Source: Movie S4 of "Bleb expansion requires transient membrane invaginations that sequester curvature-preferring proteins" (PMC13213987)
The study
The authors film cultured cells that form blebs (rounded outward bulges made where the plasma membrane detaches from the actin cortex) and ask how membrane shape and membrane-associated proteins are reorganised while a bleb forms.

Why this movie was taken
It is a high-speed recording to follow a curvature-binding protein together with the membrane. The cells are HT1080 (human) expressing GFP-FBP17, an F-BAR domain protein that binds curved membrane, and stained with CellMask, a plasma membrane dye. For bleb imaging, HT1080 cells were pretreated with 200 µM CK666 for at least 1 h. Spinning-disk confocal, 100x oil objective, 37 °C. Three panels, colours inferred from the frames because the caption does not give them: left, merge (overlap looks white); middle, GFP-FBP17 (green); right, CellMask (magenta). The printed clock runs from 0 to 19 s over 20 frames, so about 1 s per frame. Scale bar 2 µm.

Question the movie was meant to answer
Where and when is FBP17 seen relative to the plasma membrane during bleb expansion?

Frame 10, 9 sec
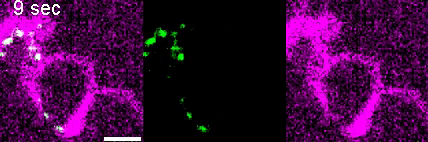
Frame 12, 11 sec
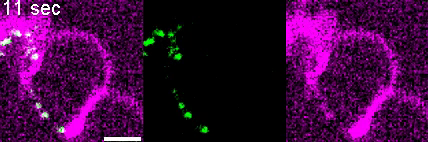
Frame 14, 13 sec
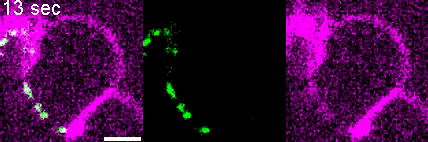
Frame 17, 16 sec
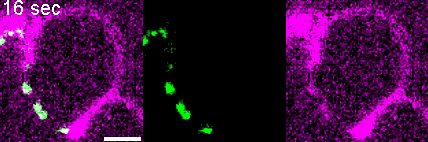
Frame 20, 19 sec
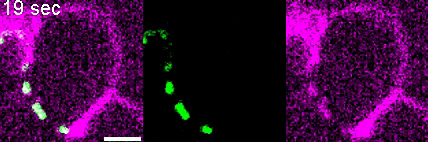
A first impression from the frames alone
Base clusters may be remnants of a two-membrane fold pulled open as the neck widens. Seen: at 6-9 s the lumen is a closed ring lying against the cell border. The shared CellMask line then breaks up over 8-13 s, leaving isolated CellMask patches that coincide with FBP17 clusters. Established: F-BAR proteins favour membrane invaginated toward the cytoplasm. Inference: the line could be bleb wall and cell border pressed around a thin extracellular cleft. Unfolding the cleft would open the neck, while pinned points remain as infolds or tubules that FBP17 coats. This would give a geometric origin for the tubules rather than requiring FBP17 to create them. Tilt out of the focal plane could also thin the line.

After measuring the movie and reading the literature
Bleb base opens in order, leaving membrane patches
In one growing bleb, the cell's old edge beneath it is lost in order from one end to the other over about 4 seconds, and the curvature-binding protein FBP17 gathers on the patches of membrane that remain; whether those patches are leftovers of a two-layer fold was not shown.

A bleb must stay connected to the cell that inflates it, so its neck has an edge where bleb wall turns back into cell border. The idea tested is that FBP17 spots at the base are leftovers of a fold pulled open as that neck widens. Two needed tests fall short. The line was not shown to be two membranes: signal before loss rose 1.21-1.67 fold at 7 of 11 positions but 0.77-1.02 at the other four (p = 0.07). Patches were not shown to precede FBP17: weak FBP17 came before or with the loss at 6 of 6 sites. Pinning and fluid entry cannot be tested here.

What is seen, in one bleb, is clear. A ring lies beside an unbroken border at 5-8 s. The border is then lost in order, from 8 s at the deep end to 12 s at the top; eight separate bins give Spearman -0.98, permutation p 0.0002, and the slope is about 0.65 µm/s. Timing is weaker in the four bins where patches persist. FBP17 onset lies within -2 to +1 s of loss (4 of 12 bins before, 4 with, 4 after), while its larger rise follows at 4 of 5 sites. The late CellMask patches coincide with FBP17 (Spearman 0.89), and do not follow its brightness as bleed-through would. Reference regions stay level.

In Movie S1, one bleb of another cell type shows the ends of the base line receding outward, with spots between; it carries no FBP17. The other opened movies cannot test the order.

The best reading is progressive neck opening (0.8 in this plane). A fold whose leftovers seed the patches is possible (0.4). New tubules forming at the moving edge would give the same pictures, and a tilted edge crossing the focal plane is not excluded.

Neck widening by progressive membrane-cortex detachment is known (PMC5709380). The source paper publishes this bleb as Fig. 2C, calls the invaginations de novo, proposes residual cortex attachments as nucleation points, and draws two stacked bilayers at the base in Fig. 3E and S5D. What I did not find there is the ordered loss, its speed, or a remnant origin. Since reported tubules reach 1-3 µm by 12 s, leftovers could only be starting points. An impermeant fluid dye with fast volumes would decide it.

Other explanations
(a) De novo tubulation at the base (paper). For: SBI number and length rise from zero (Fig. 2F, G); early FBP17 at or before line loss; Cav1 enriched before FBP17. Against as sole origin here: membrane was already on the line. New tubules forming at a moving neck edge would give the same order. About 0.45, and compatible with neck opening.
(b) Tilted edge sweeping through the plane, or neck already open above or below. For: single plane; the lumen must connect to cytoplasm somewhere. Against: stationary patches, steady reference regions. Not excluded; about 0.15.
(c) FBP17 bleed-through. Against: patch CellMask does not follow FBP17; base signals appear with WGA, PLCdelta-PH and DiI. Under 0.05.
(d) Bleaching, drift, display. Against: level reference regions. Under 0.03.

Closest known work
PMC13213987 (opened; source): same bleb and patches, two-bilayer drawings, residual cortex; says SBIs form de novo.
PMC5709380 (opened in passages): bleb model with progressive membrane-cortex detachment; states that the observed neck radius kept increasing, using Charras 2008 data, and cites a membrane-peeling theory. So neck widening by peeling is known. The passages read mention neither patches left behind nor FBP17.
PMC12699424 and PMC8371123: search openings only, not opened; linker detachment model, and reservoir invaginations held by dynamin.
Charras 2008 was not available at the id tried.
Left as new: FBP17 patches appearing in step with the opening front, in 1 bleb, and the untested remnant origin.

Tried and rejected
Fixed CellMask threshold: no drop time at 2 positions and late times at others where a patch persists; replaced by change points, then by non-overlapping bins. Against the reading: two-layer ratio below 1 at 3 of 11 positions and 1.02 at a fourth; early FBP17 before loss at 3 of 6 sites; faint FBP17 at 7 s at the deep end. Lumen brightness uninformative. S7: Cav1 on the border from the first frame, FBP17 joins Cav1 spots; no membrane dye, so not a test of the fold.

